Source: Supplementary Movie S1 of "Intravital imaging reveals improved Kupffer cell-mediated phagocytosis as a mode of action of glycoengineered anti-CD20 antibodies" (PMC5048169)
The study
The authors use intravital two-photon imaging of the liver in living mice, together with liver transplants and flow cytometry, to examine how anti-CD20 antibodies, which bind B cells, act in the body, and whether antibody modifications change this.

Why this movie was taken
It tests rituximab, a clinical antibody against human CD20, in transgenic mice whose B cells express human CD20 (hCD20Tg). Before imaging, mice received i.v. anti-F4/80-FITC (green, labels Kupffer cells, the macrophages of the liver) and anti-B220-PE (red, labels B cells). The liver was exposed for imaging and the mouse was treated with 200 µg rituximab. Single panel, 37 frames; the printed clock runs from 00:00 to 24:36, read as min:s (about 41 s per frame). The exact injection time relative to the clock is not stated. No scale bar is visible in the first or last frame. White circles in the late image are annotations added by the authors.

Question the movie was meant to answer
How do B cells in the liver behave in relation to Kupffer cells around the time of rituximab treatment, and does this change over time?

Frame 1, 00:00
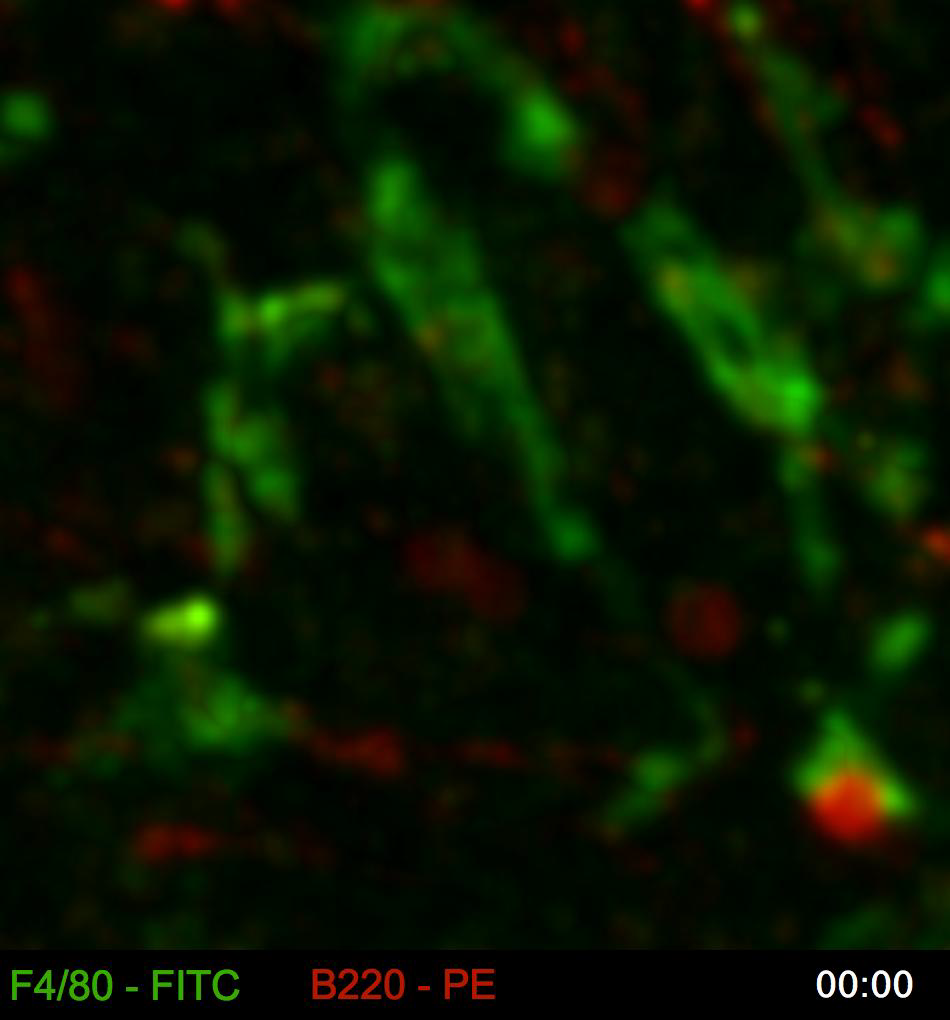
Kupffer cells, the liver's resident macrophages, sit inside the sinusoids, the narrow capillaries that carry portal blood past plates of hepatocytes. Here F4/80 outlines them as long, branched bodies, several stretched in parallel along what are probably sinusoids, while the dark areas between them are largely unlabelled hepatocytes. From that position they sample slow blood and, as known from other work, capture bacteria, old cells and antibody-coated particles through scavenger, complement and Fc receptors. B cells normally pass through with the blood, touching Kupffer cells only briefly. Rituximab should coat those expressing human CD20, and its exposed Fc could let Kupffer Fcγ receptors grip and engulf them; the experiment asks whether passing B cells become held.

At this moment few B cells are evident. One compact, strongly B220-positive cell lies against a Kupffer cell that appears to cup it, so at least one contact exists already. A single frame cannot tell a passing touch from arrest or early engulfment, nor whether rituximab has reached this cell. A few dimmer round profiles lie apart from macrophages and may be B cells partly out of focus; the fainter streaks could be cells smeared by flow during scanning, or background. Most Kupffer cells carry no obvious B cell.

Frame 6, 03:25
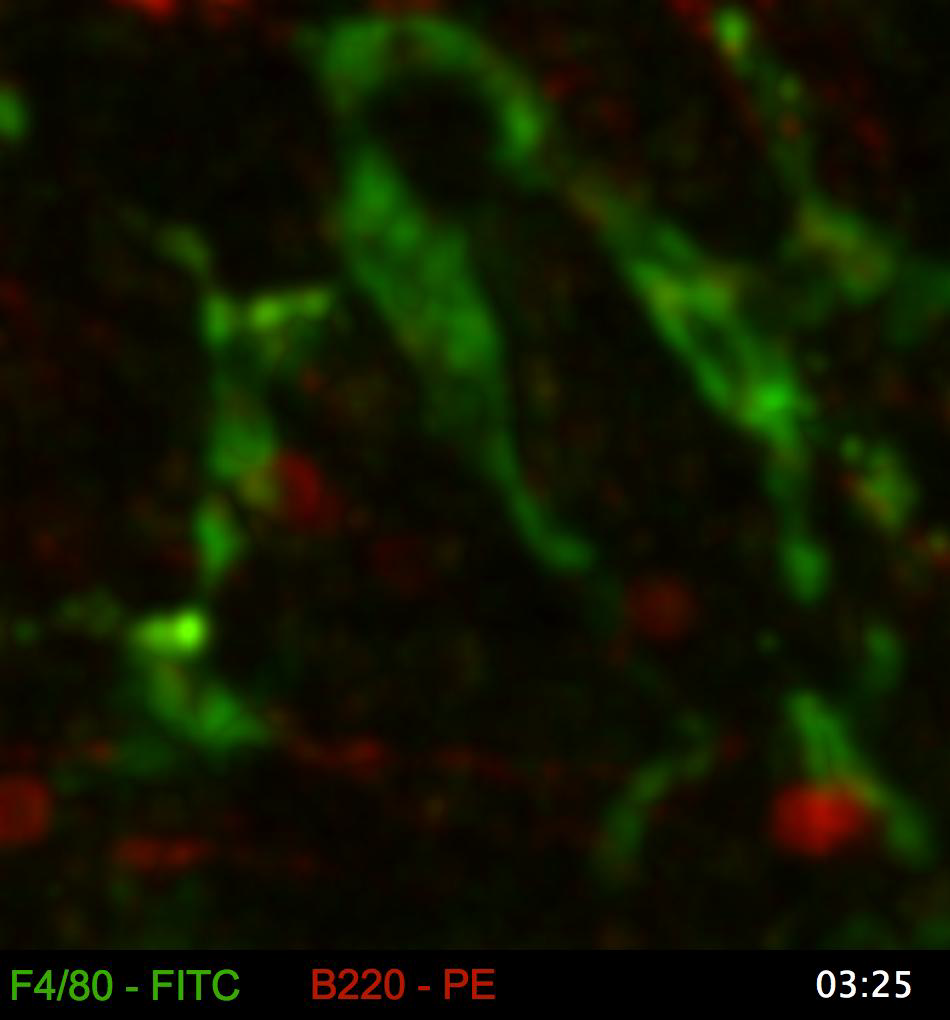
B cells are now staying in the sinusoids rather than passing with the blood, which would carry a free cell away well within one 41 s frame. The strongly B220-positive cell remains against the same Kupffer cell for all 3.4 min, while its partner changes from a cap over it to a longer body along its side. The contact is therefore held but mobile; at 03:25 the B cell looks broader, through deformation or a second overlapping cell.

A second B cell has appeared against another Kupffer cell by 01:22, but this contact is not continuous. The cell tapers away from the macrophage at 02:03, rounds up with a clear gap between the two at 02:44, and overlaps it again by 03:25, as a tethered or crawling cell might. Another B cell stops at the edge of the field from 02:03 to 03:25. Ordinary adhesion could explain such pauses; bridging by rituximab would need the drug to be present already, which these frames do not show. B220 stays in compact, cell-sized bodies, so engulfment is not evident.

The faint streaks low in the field persist in place, so they are probably fixed structures or background rather than flow-smeared cells.

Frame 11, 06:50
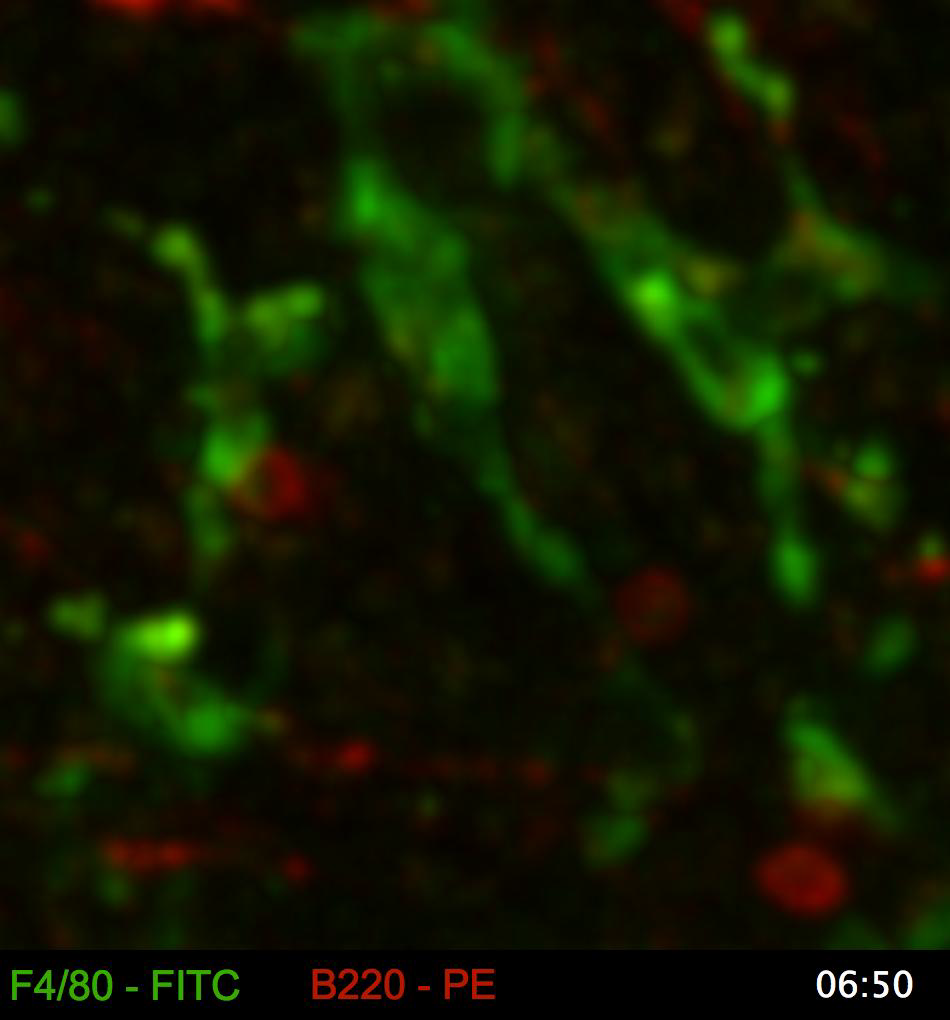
B cell behaviour is now mixed: some cells stay held, one lets go and others move through. The strongly B220-positive cell keeps its Kupffer contact until 05:28, but by 06:09 it has shifted by about three quarters of a cell diameter and a gap separates them. It remains nearby at 06:50, so it is probably still tethered to something, perhaps endothelium or an out-of-plane macrophage process. Dimmer B220 signal stays at the Kupffer cell, favouring the earlier idea of a second, overlapping B cell, although membrane torn off by the macrophage (trogocytosis) is possible.

The second B cell stays on its Kupffer cell throughout this interval, after the brief gap at 02:44, and their signals overlap at the contact. Its B220 rim remains intact, so this looks like firm adhesion, not completed engulfment. Another round B cell holds position near the tip of the central Kupffer cell. A dimmer one moves toward it by a little over a cell diameter per frame, slow enough for crawling, reaches it at 04:47 and is then lost. The B cell at the edge of the field is gone by 04:06. Cells that arrive, pause and leave within minutes fit reversible adhesion better than capture.

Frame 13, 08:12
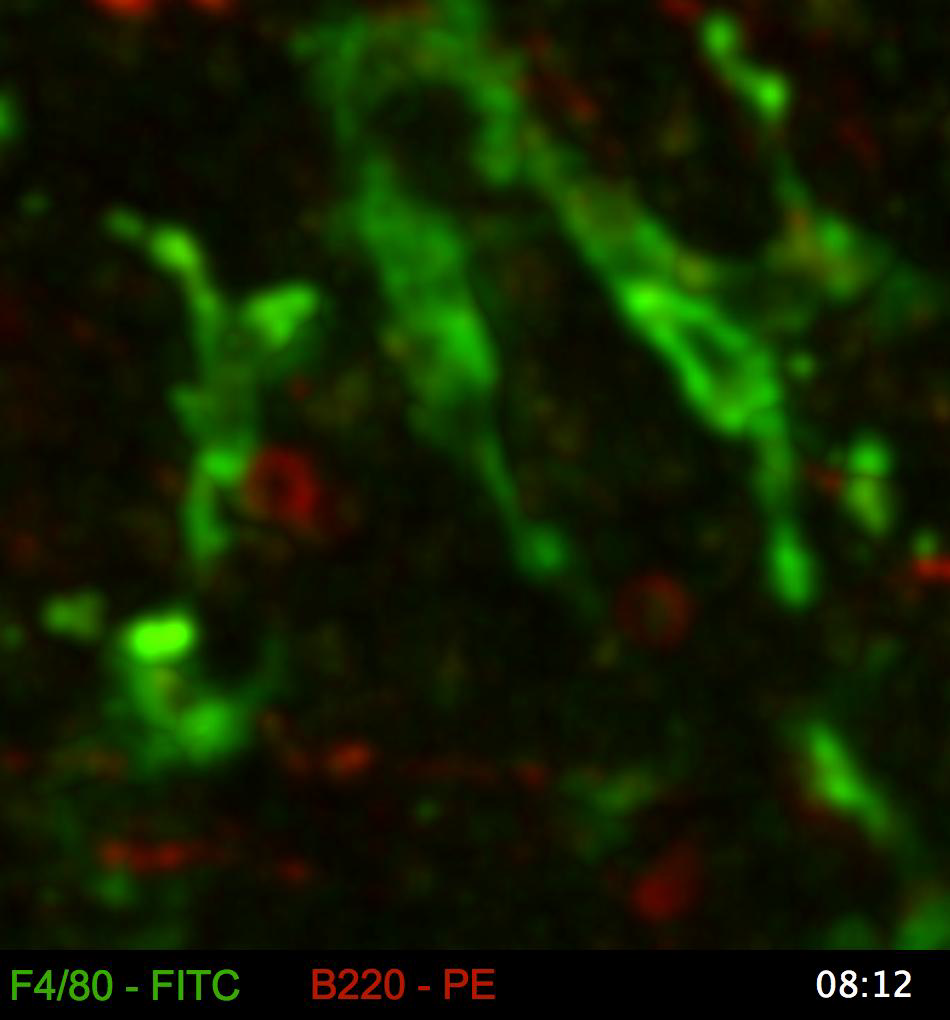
The released B cell now moves farther from its first Kupffer cell, then stops again. Between 06:50 and 07:31 this strongly B220-positive cell shifts by about 1.7 cell diameters, then holds its new position to 08:12 while its profile shrinks and tapers. Free blood flow would have swept it away, so brief release and re-arrest, or fast crawling, is more likely, perhaps on endothelium, since no clear F4/80-positive partner touches it; that it is the same cell across the 41 s gap is assumed. The tether I proposed at 06:50 was therefore temporary at best. Dim B220 remains along the abandoned macrophage, still compatible with a second cell or trogocytosed membrane.

The second B cell keeps its contact, but by 08:12 overlaps its Kupffer cell less and shows a nearly complete B220 rim, which argues against progressive engulfment so far. The third stays arrested near the central Kupffer cell's tip. Another Kupffer cell encloses an F4/80-poor space, but it has done so since the start and holds no distinct B220, so it is probably unlabelled cell interior rather than a swallowed B cell. F4/80 brightens over the whole field at 08:12, so brighter macrophages here do not mean activation.

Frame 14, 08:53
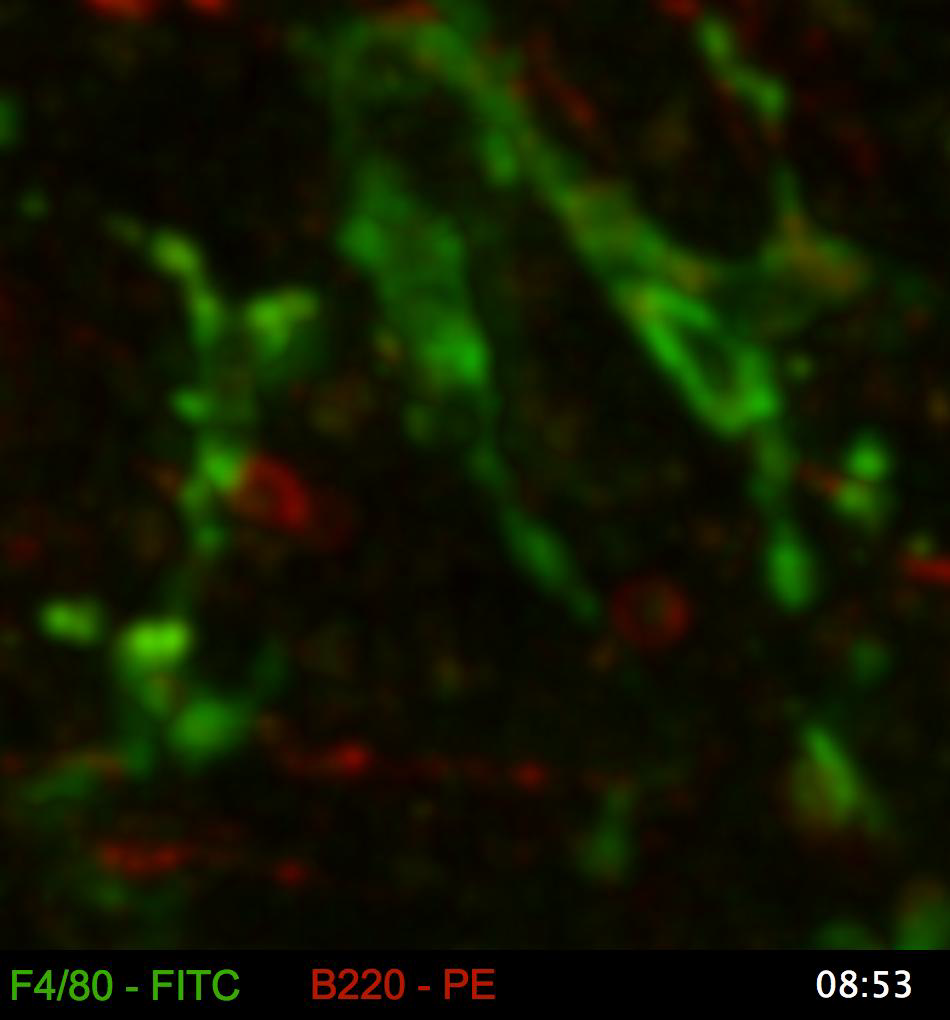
The released B cell is now gone: its second stop lasted no more than about a minute, and by 08:53 no strongly B220-positive cell remains there. It probably detached into the blood or crawled out of the focal plane, and its shrinking profile at 08:12 may have been the start of that exit. Nothing suggests a macrophage took it up. Dim B220 still overlaps the Kupffer cell it first touched.

The other two B cells stay. The second looks more elongated, its near end against its Kupffer cell, as expected of a cell pulled at an adhesion point, though crawling or dim B220 just behind it would look similar. The central Kupffer cell's process, only faint beyond its swollen tip at 08:12, now reaches almost to the third B cell, which has not moved. This link is the clearest yet, but fainter ones came and went earlier, as at 02:03 and 06:09, so it may be repeated probing or a thin process moving in and out of focus. Both B cells keep their B220 rims, so neither looks engulfed.

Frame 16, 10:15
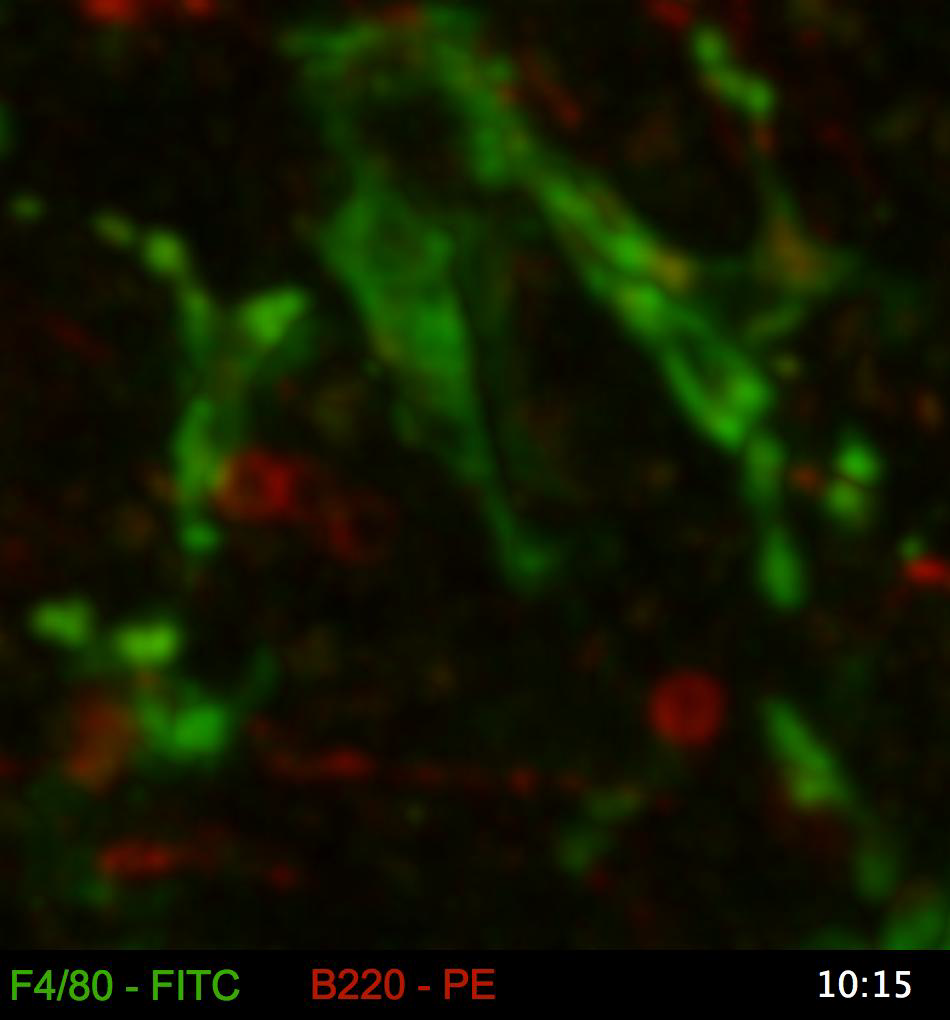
B cell traffic continues, with arrivals and departures while one Kupffer contact persists. A strongly B220-positive cell arrives between 08:53 and 09:34 against the same Kupffer cell that the first B cell abandoned, so one macrophage can be visited in turn without keeping its visitors. By 10:15 the newcomer has moved off by about half a cell diameter, leaving a gap, so it has slowed without firm capture. The third B cell, in place at 09:34, has vanished by 10:15. It probably left, although it could have crawled to the newcomer's position if the newcomer departed; the newcomer's stronger B220 signal favours the first reading.

The central Kupffer cell's process fades back before that B cell disappears, ending in a blunt tip. Retraction or a focus change could explain this, but the near-contact I noted at 08:53 did not become capture.

The second B cell stays pressed against its Kupffer cell, and the dim B220 trailing behind it now resolves as a separate ring, probably another B cell. Another blurred B220-positive body of about cell size appears beside the lower Kupffer cluster. Neither site shows clear engulfment.

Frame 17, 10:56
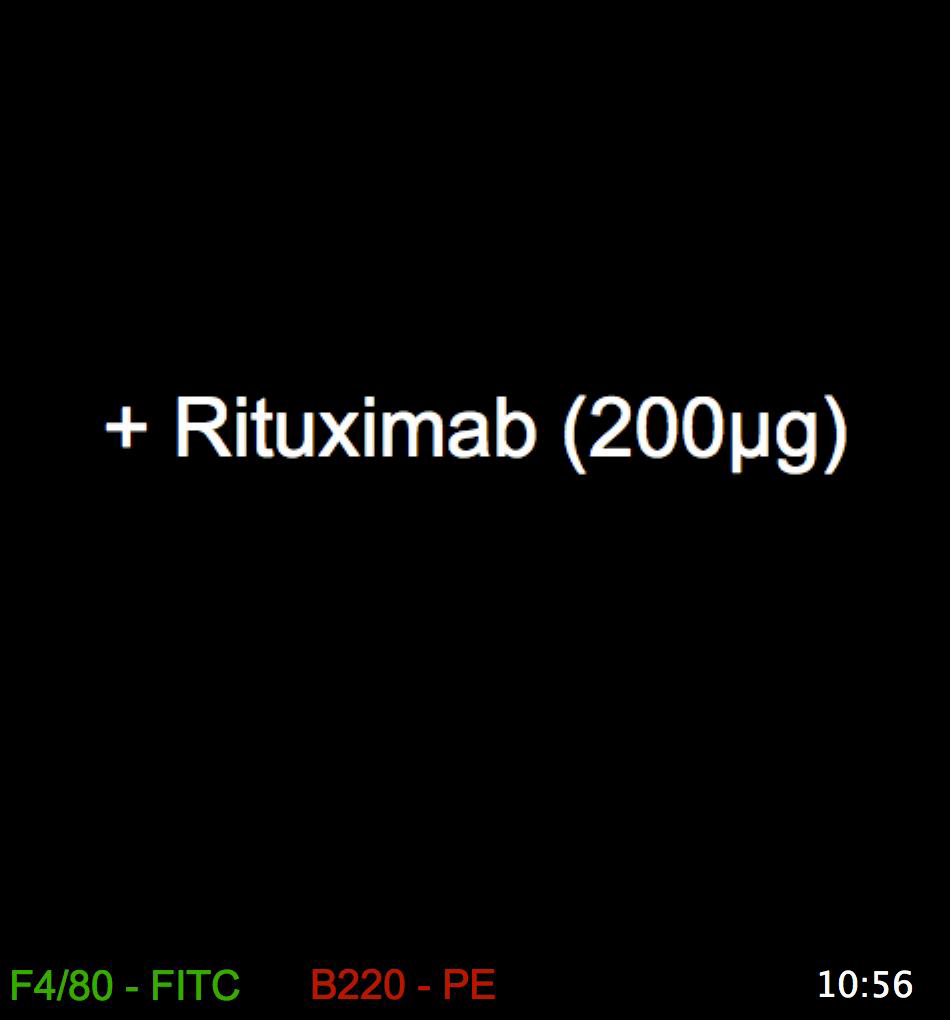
Rituximab enters the experiment here: the title card "+ Rituximab (200µg)" stands in for the tissue at 10:56, so no cell behaviour can be read from this frame.

This corrects my earlier notes: everything up to 10:15 was most likely the untreated baseline, so rituximab bridging CD20 to Kupffer Fcγ receptors cannot explain the held contacts or any suspected trogocytosis. Ordinary adhesion or slow crawling in the sinusoids probably does, although the injected anti-B220 antibody could contribute some Fc-mediated tethering. Without rituximab, B cells already paused for minutes: one stayed beside its Kupffer cell from 01:22 to 10:15, with a brief gap at 02:44, while others left with no sign of uptake.

A lasting contact alone is therefore weak evidence of drug action. Once rituximab coats human CD20, capture should show as more B cells stopping at Kupffer cells, fewer releases, and B220 signal becoming enclosed by F4/80-positive membrane. The card does not show how quickly the antibody reaches the liver.

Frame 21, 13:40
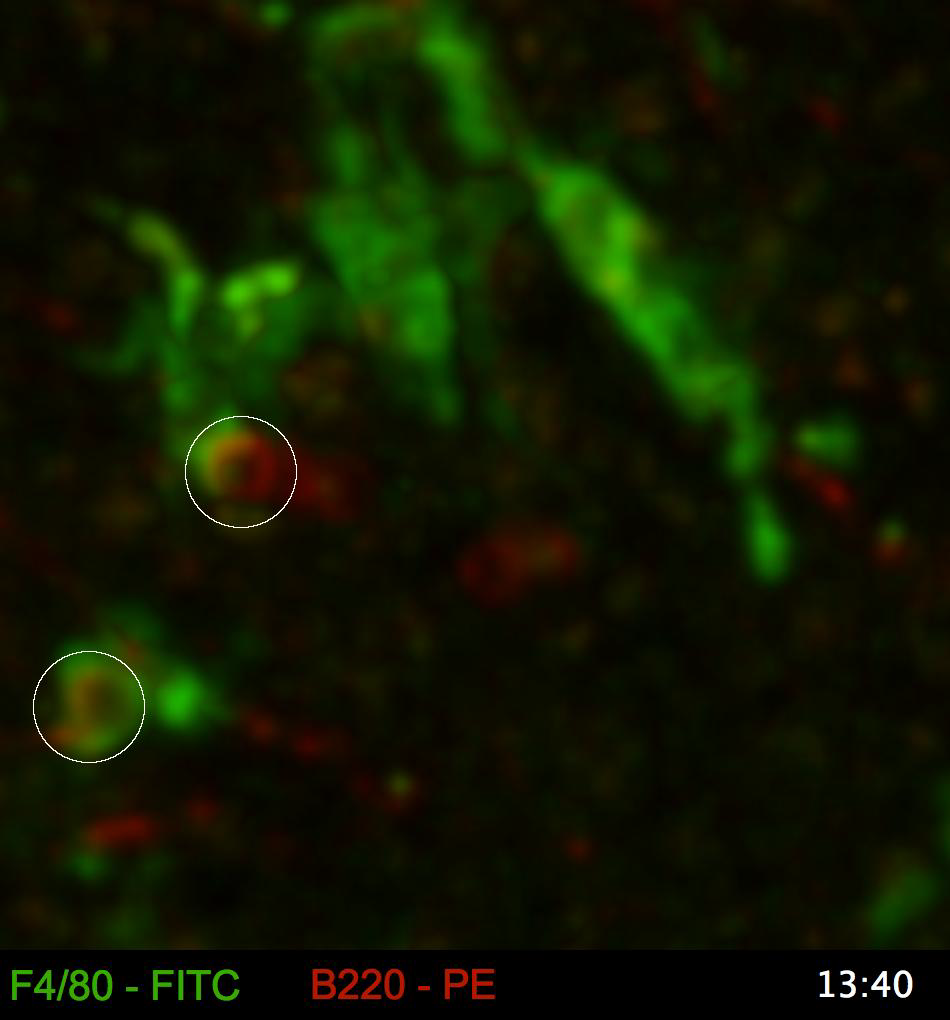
B cells are now in close contact with Kupffer cells at two sites, the arrangement expected if rituximab on CD20 engages macrophage Fcγ receptors. At the upper site, the Kupffer cell presses against one side of a round B cell, where F4/80 and B220 overlap as a crescent along roughly a third of the rim, while the opposite side remains free. This fits adhesion or an early phagocytic cup. At the lower cluster, F4/80 now lies all around a dimmer B220 ring that at 10:15 was only beside the macrophages, so engulfment may be further along, although macrophage membrane above or below the B cell would look similar.

Both sites match contacts already present at 10:15 once tissue drift is allowed for, so the drug may be strengthening old contacts rather than making new ones. The circles mark the authors' chosen cells and are not independent evidence. Two adjoining B220-positive bodies, or one elongated B cell, lie away from macrophages, so capture is not universal. The focal plane has also shifted: the Kupffer cell the first B cell touched is no longer visible, so B cells missing here have not necessarily left. Arrest, release and the time since injection cannot be judged from this first tissue view after the card.

